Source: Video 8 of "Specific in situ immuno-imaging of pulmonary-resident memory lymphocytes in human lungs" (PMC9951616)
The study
The authors combine fluorescent antibodies with fibre-based endomicroscopy (KronoScan system, Panoptes fibre), recording fluorescence intensity and lifetime, in donated human lungs ventilated outside the body.

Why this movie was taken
Single cells from human lung digests were stained beforehand with FITC anti-CD69 (green) and PE-Dazzle anti-CD20 (red), the marker pair chosen for resident memory B cells, then instilled into the alveolar space through the fibre. Four panels, left to right: green intensity, green lifetime, red intensity, red lifetime. Intensity bars run 10 to 80; lifetime bars 0 (blue) to 5 (red), unit not printed (presumably ns). Elastin in the alveolar walls is autofluorescent in green. Scale bar 100 µm; recorded at about 3 frames per second. The printed time and file name differ between the first and last frames (13.29.42 and 13.29.59), so the movie apparently joins separate recordings; the printed frame number is a count, not a time.

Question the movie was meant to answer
Can instilled antibody-labelled cells be told apart from the surrounding lung by intensity, lifetime or both, and in which channels?

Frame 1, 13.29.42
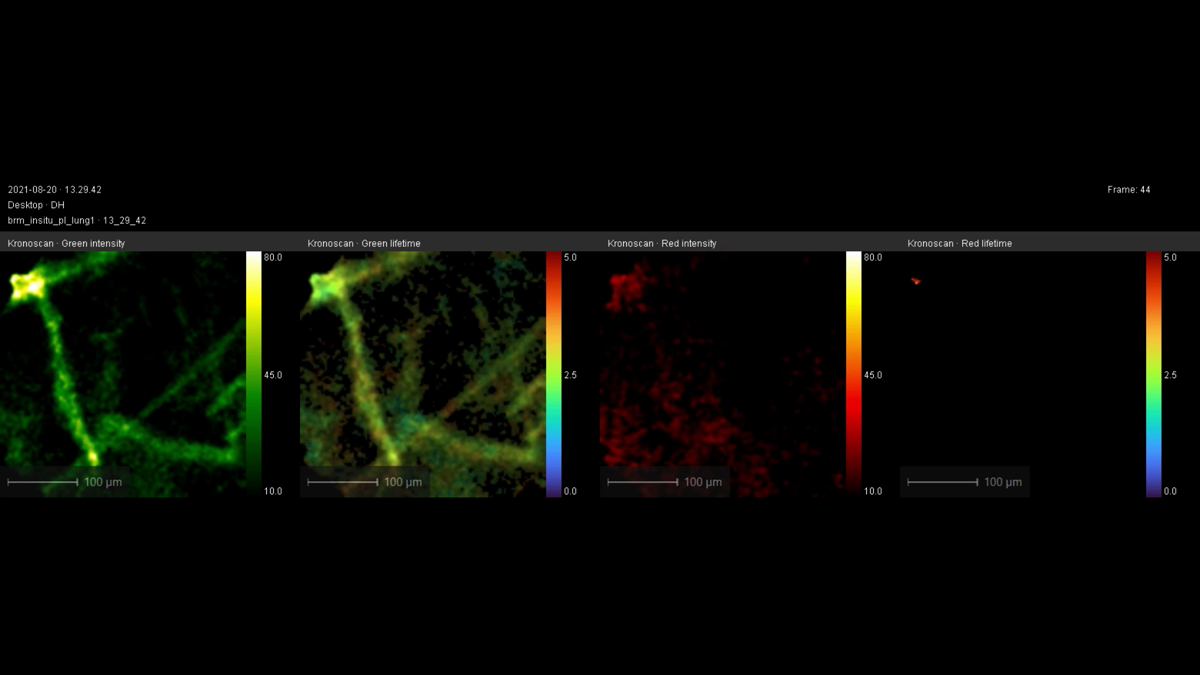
The distal lung is a foam of air sacs divided by thin septa, whose elastin fibres stretch as the lung fills and recoil as it empties. Resident memory B cells normally stay in lung tissue and can respond quickly to returning pathogens; CD20 marks the B lineage, and CD69 is known to oppose S1PR1-driven exit from tissue. Here, pre-stained digest cells have been placed on the airspace side, so the experiment tests whether their labels can be detected against autofluorescent matrix, not how resident cells behave.

In this frame the alveolar scaffold dominates: elastin strands outline dark airspaces in the FITC channel and have mid-scale lifetimes, roughly 2.5 to 3.5. No separate round cell stands out. The strands converge on a very bright node about 50 µm across, much wider than a single lymphocyte (typically 7 to 10 µm). Its lifetime overlaps that of the strands, so it is probably thickened elastin where septa meet, although adhering cells could contribute. The PE-Dazzle channel is faint at the node and diffuse elsewhere, which could be broad tissue autofluorescence, and its lifetime map has only a speck at the node, probably because photons are too few. CD20 labelling is therefore not established here.

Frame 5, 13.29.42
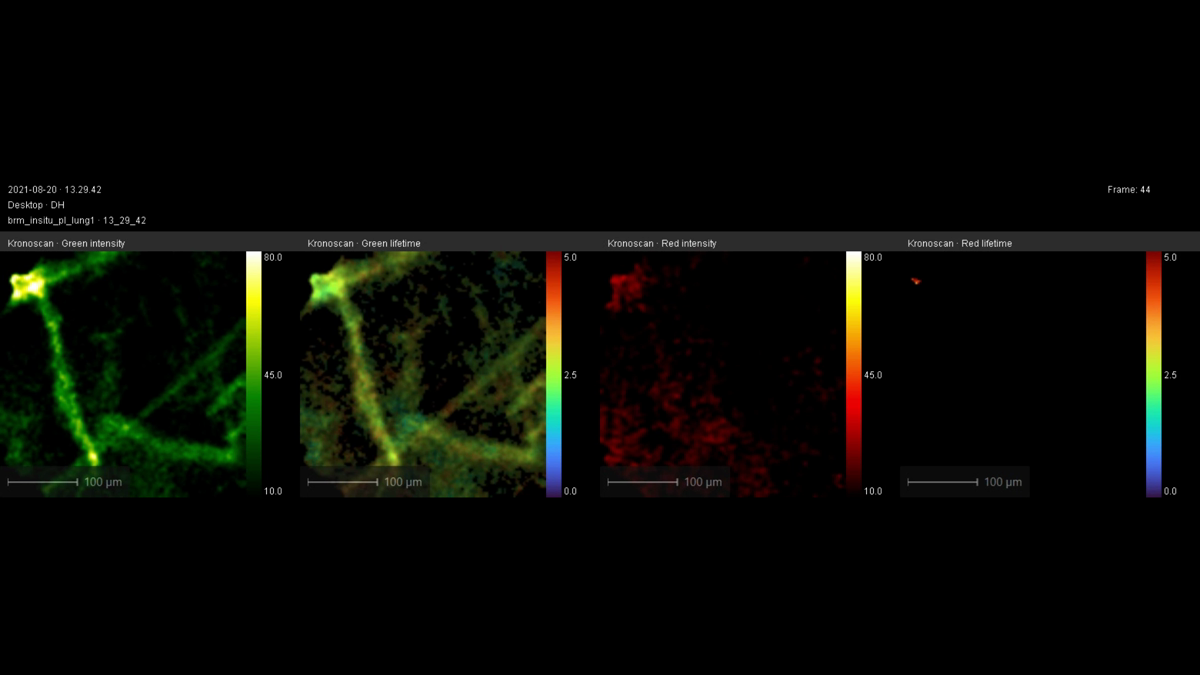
The septa and any instilled cells show no resolvable change, and the frame counter stays at 44, so this is probably the same acquired image held on screen. The apparent stillness therefore says nothing about whether the lung was between breaths, or whether cells were stuck to the alveolar wall.

The held view does refine the lifetime reading. The bright node sits toward the shorter end of the elastin range, near 2.5, while parts of the adjoining strands reach about 3 or more. A dim patch beside the lower strand junction is shorter still, nearer 2. FITC-anti-CD69 on cells could mix with elastin emission to give such shifts, but so could other autofluorescent molecules, or noise where photons are few. Neither site shows a cell-sized outline or a convincing matching PE-Dazzle signal, so a CD69⁺CD20⁺ B cell still cannot be identified.

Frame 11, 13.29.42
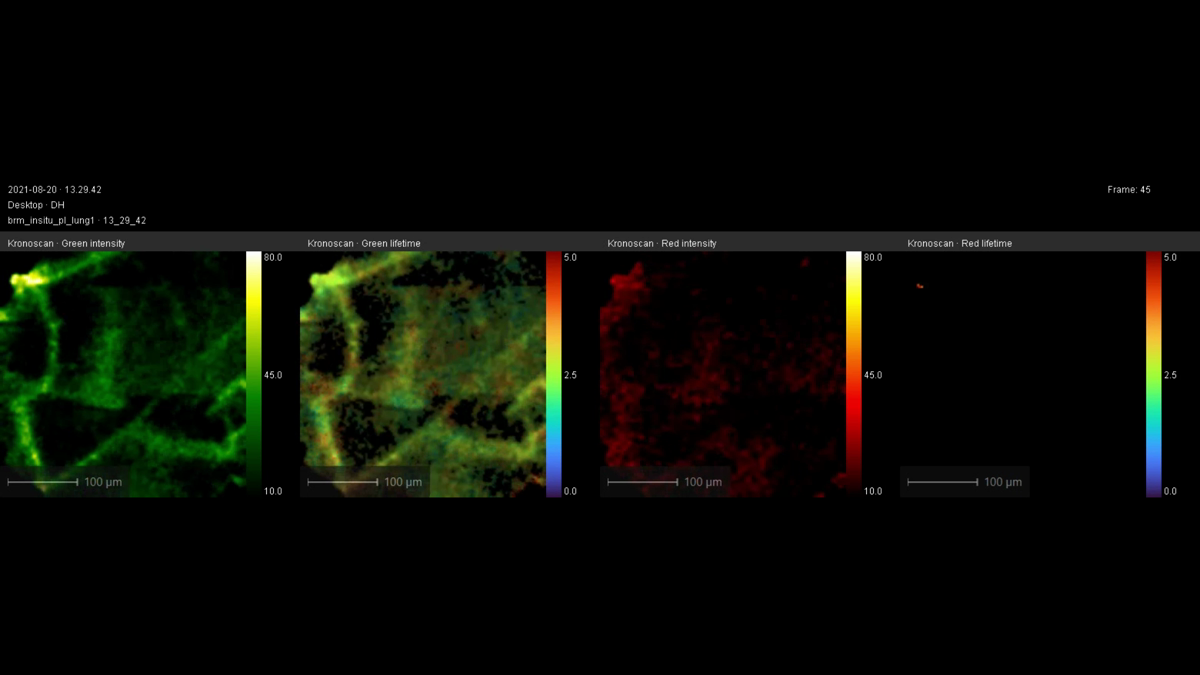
The alveolar walls have now shifted and changed shape against the fibre tip within one frame, about a third of a second. That is far too fast for cell crawling or matrix remodelling, so it is passive mechanics, probably ventilation or fibre movement. The long elastin strand is displaced and kinked below the bright node, while the fainter strand beside it has brightened and haze fills the neighbouring airspace, suggesting that another wall has come closer to focus. Sharp horizontal offsets suggest tissue moved during the scan, so the kink may not be a true bend.

The short-lifetime patch, still near 2, has apparently travelled roughly 30 µm with the fainter strand, remaining at its foot. That makes random noise less likely and fits something attached to the wall, but not specifically a FITC-anti-CD69⁺ cell. PE-Dazzle-channel signal now extends from the node along the displaced septum, favouring tissue autofluorescence over CD20 labelling.

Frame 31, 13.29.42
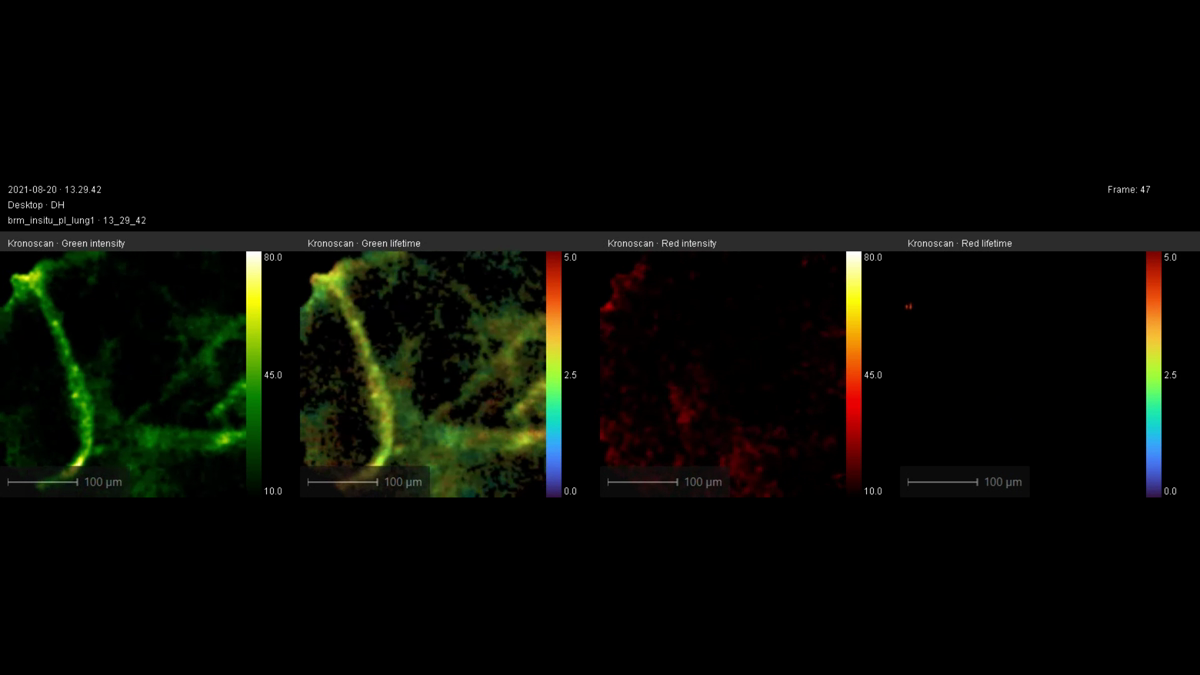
Something attached to, or lying beside, the alveolar wall briefly came into focus and then left it, giving a possible but weak candidate for instilled labelled cells. At frame count 46, near the earlier short-lifetime patch, a curved object flared brighter than the adjoining septum. Its green lifetime was about 2.2, against 2.7 to 3 in the elastin, and it matched a PE-Dazzle-channel streak bright enough to give a lifetime, mostly 2.9 to 4. In the study's dish recording, cells stained with this antibody pair read about 1.7 and 2.1, so the green shift could include FITC label, but the PE-Dazzle-channel lifetime is too long for clean label. At 70 to 80 µm long it is also no single round lymphocyte. It could be a clump or a cell smeared by motion during the scan and mixed with wall signal; a broadly autofluorescent macrophage, wall tissue or debris fits as well.

Only faint PE-Dazzle-channel signal and a dim short-lifetime patch now remain nearby, so it probably moved out of focus or was displaced by tissue motion. The elastin strand now runs smoothly from node to junction, suggesting its earlier kink was largely scan distortion.

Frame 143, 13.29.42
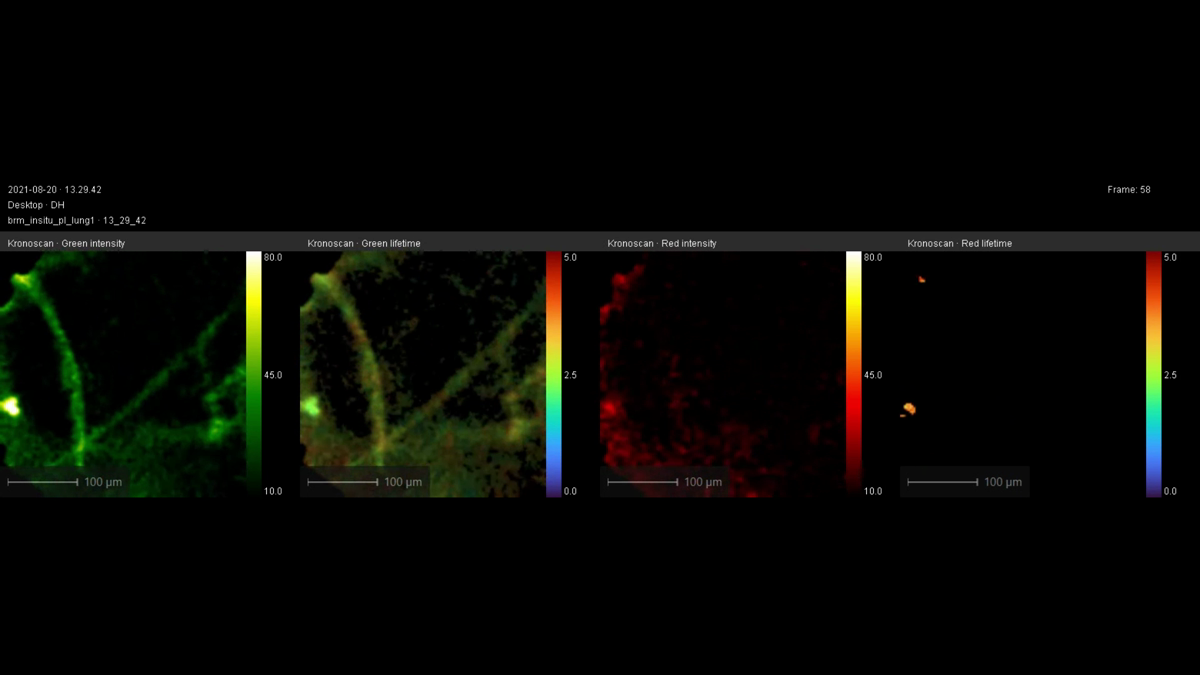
A compact, very bright object has come into view across the airspace from the long elastin strand, but its lifetimes look more like tissue than like the instilled label. A faint patch flickered there and vanished; within a second it was a two-lobed body 25 to 30 µm across at the field edge, at the top of the FITC scale. An alveolar macrophage or an elastin junction could look like this; a few clumped lymphocytes are possible but less well supported.

It then moved roughly 20 µm in about a second, far too fast for crawling. As the elastin strand also changed curvature, breathing motion probably carried it, perhaps attached to the adjoining septum.

FITC intensity separates it best from the strand. Its green lifetime, about 2.3 to 2.4, lies between the strand's 2.7 to 3 and the 1.7 of stained cells in the study's dish recording. PE-Dazzle-channel signal coincides but is weak, with a lifetime near 3.6 to 4, the same as the elastin node (about 3.8) and far from the stained cells' 2.1. A measurable PE-Dazzle-channel lifetime therefore does not by itself indicate CD20.

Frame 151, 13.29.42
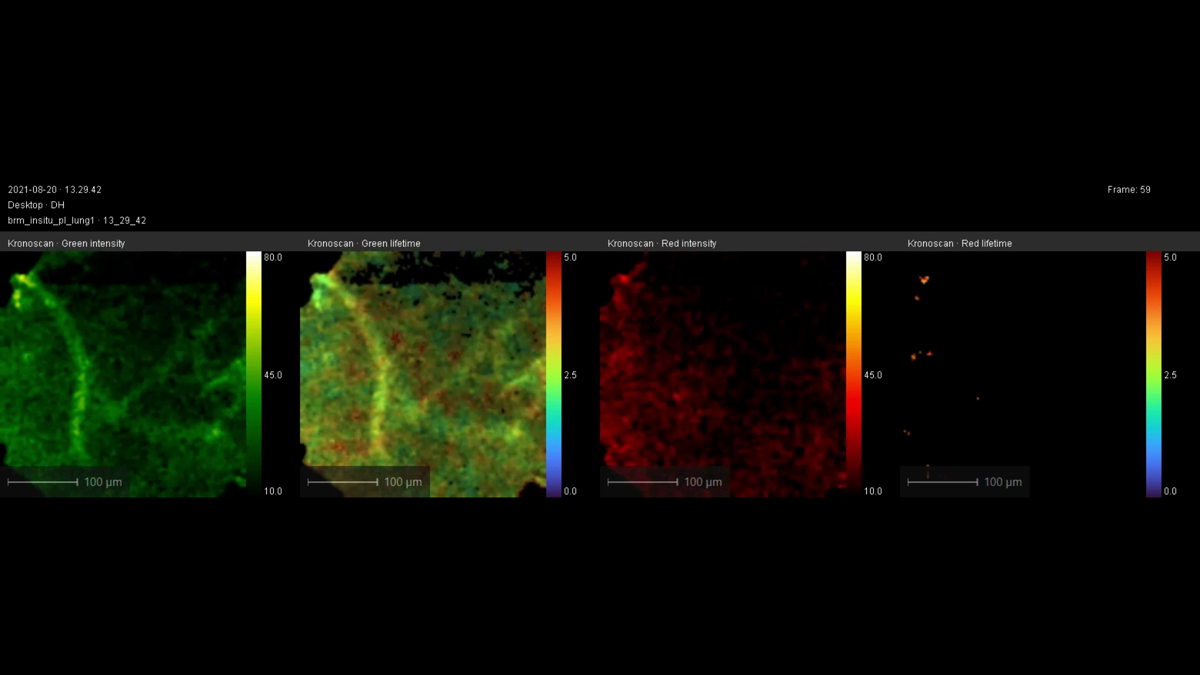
The airspace has filled with diffuse fluorescence within one frame, and the compact candidate cell body is no longer distinguishable where it lay. The haze starts at a sharp line across the field, so it switched on partway through the scan. That is too abrupt for cell recruitment or gradual staining. It could be instilled fluid carrying free dye or out-of-focus cells reaching the fibre tip, or tissue suddenly pressing against it; stray light is also possible.

The long elastin strand persists but bows further while its upper node stays nearly in place, so the wall also moved mechanically. The candidate may have been carried away, or hidden. A bright lobe beside the node has a similar lifetime, but cannot be traced to it.

The haze's patchy FITC-channel lifetimes, roughly 2 to 4, overlap those of elastin and the candidate, so lifetime alone would not pick out a cell here. PE-Dazzle-channel signal rises broadly too, and its scattered lifetime specks do not establish CD20⁺ cells.

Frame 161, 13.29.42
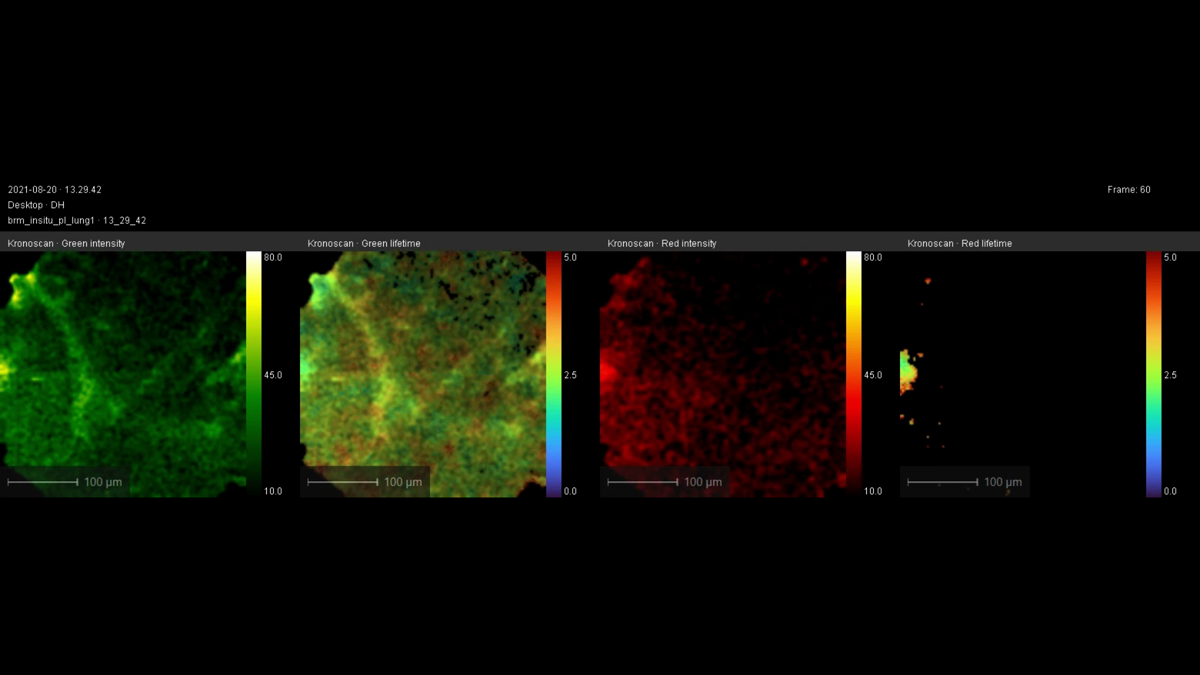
A new candidate for instilled labelled cells has entered the edge of the field, beyond the long elastin strand, within one acquired frame. It has the clearest PE-Dazzle-channel signal since the earlier flare. Its PE-Dazzle-channel lifetime is about 3 overall, with a shorter core near 2.5 to 2.8 and a longer rim, whereas the elastin node still gives only specks near 3.5 to 4. The core comes closer to the roughly 2.1 of stained cells in the study's dish recording than anything seen so far, and the rim may mix in background. Its FITC lifetime, about 2.3, is only modestly shorter than the strand's 2.65, so the green channel separates it poorly. The visible part is roughly 65 µm tall and cut off at the edge, far larger than one lymphocyte: clumped cells, an autofluorescent macrophage or a wall junction under haze all remain possible.

The haze now covers the whole airspace, making a momentary flash unlikely and fitting persistent fluid or out-of-focus material. The strand is dimmer, less bowed and offset partway along, so moving tissue or fluid probably brought the object in.

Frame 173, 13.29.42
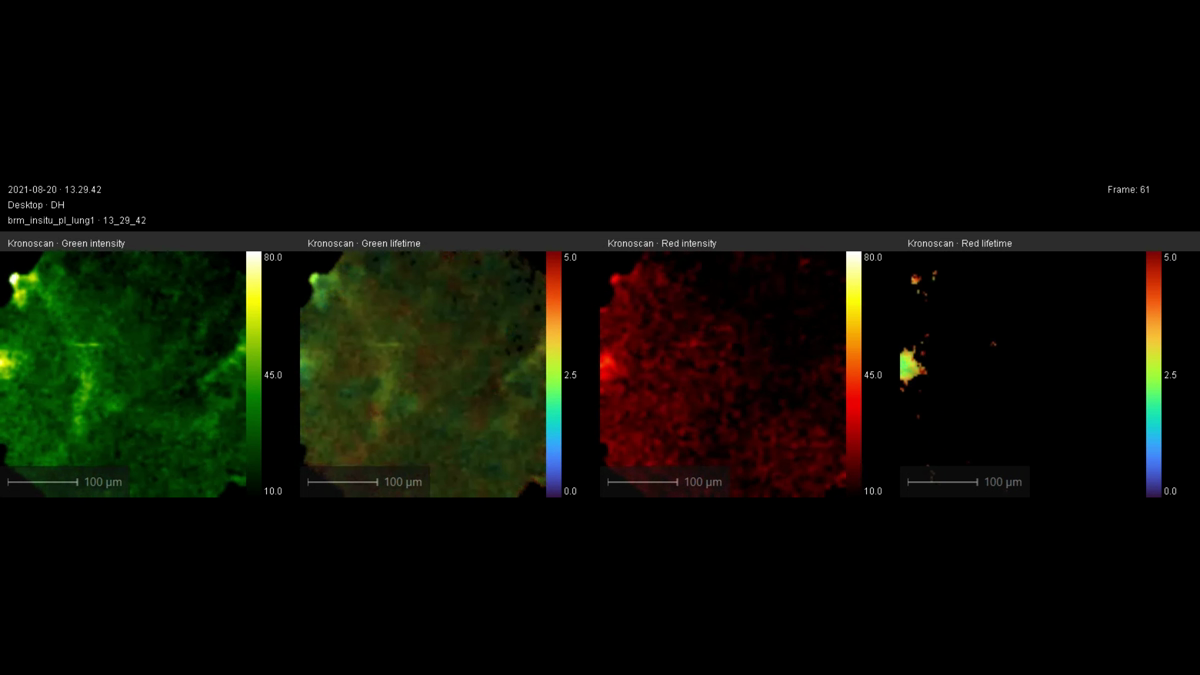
The candidate cell clump at the field edge has persisted into a second frame while the septum beside it changes, so it is a real object rather than a one-scan flash. It has shifted only about 10 µm and is slightly brighter in both channels. Its PE-Dazzle-channel lifetime repeats the earlier pattern, about 3 overall with a shorter core near 2.5 to 2.8 and a longer rim, against a few specks near 3.8 at the elastin node. This repeat suggests that PE-Dazzle intensity and lifetime together can set it apart from the node. Its FITC lifetime, about 2.3 to 2.5, is now close to that of elastin, so FITC label is not shown, and a macrophage or wall tissue is not excluded.

The upper half of the long elastin strand has faded into the haze, while its lower half ends abruptly at a scan-line streak. Elastin cannot be degraded this quickly, so the septum probably moved or tilted out of focus during the scan. The darker FITC-lifetime map probably reflects display scaling, since the haze itself has not dimmed.

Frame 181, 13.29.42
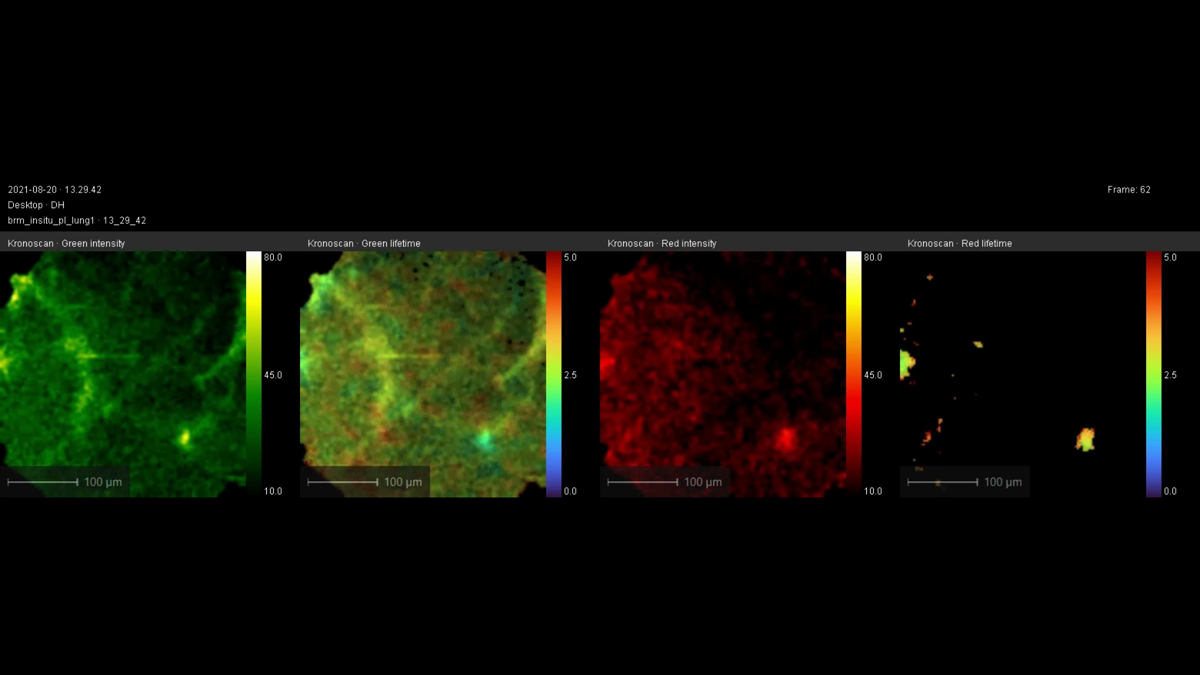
A smaller, better-isolated candidate for instilled labelled cells has come into view in the airspace, well away from the long elastin strand, within one acquired frame. It is compact and slightly elongated, about 15 by 25 µm in the FITC channel, so one blurred cell or a few clumped lymphocytes are plausible; a macrophage would also fit this size. Its green lifetime, near 2 to 2.1, stands out from the haze and from the elastin at about 2.7. Its clear PE-Dazzle-channel signal has a lifetime near 3, longer at parts of the rim, which is still closer to the edge clump than to the roughly 2.1 of stained cells in the study's dish recording; haze over it may lengthen the reading.

A curved septum across the field offers a useful contrast: it has sharpened in the FITC channel but gives no obvious matching PE-Dazzle signal. Elastin alone therefore does not explain the object, although CD20 is not proven.

The edge clump is now less visible and the long strand's upper half has returned, supporting tissue motion or refocusing rather than elastin loss.

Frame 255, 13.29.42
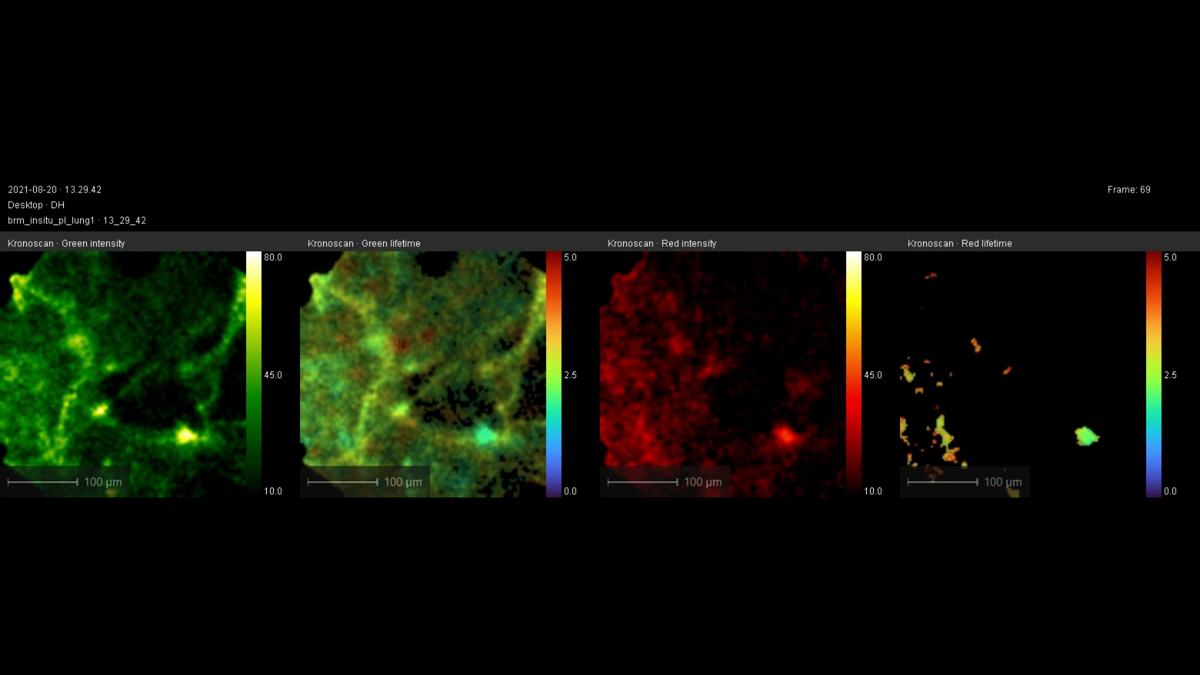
The isolated candidate cell or clump has stayed in view throughout, now about 30 µm across, and appears to lie against a thin alveolar septum. My earlier placement of it free in the airspace now looks doubtful: as the haze beside it thinned over the last frames, fine walls sharpened and appeared to meet it. It drifted about 25 µm in just over a second, then returned about 20 µm within one frame, which fits tissue motion rather than crawling. The haze still fills the upper airspace, so the clearing is local, probably wall or fluid movement.

The labels now separate better. The candidate's FITC lifetime holds near 2.0 to 2.2, while the septa read about 2.7. Its PE-Dazzle lifetime fell from about 3 to 2.3, against roughly 3 to 4 in wall specks, and most of that fall came before the haze cleared, so haze mixing alone cannot explain it. FITC-anti-CD69 plus PE-Dazzle-anti-CD20 is a stronger reading, although a macrophage remains possible. By contrast, the edge clump lengthened to about 3.4 even in its core and then faded, so it now looks more like wall.

A second small body, about 17 µm across, appeared lower down at counts 67 and 68 with similar values (FITC 2.1, PE-Dazzle 2.3 to 2.7) and was gone by count 69. A bright spot across the airspace lacks any PE-Dazzle match, so it is more likely elastin.

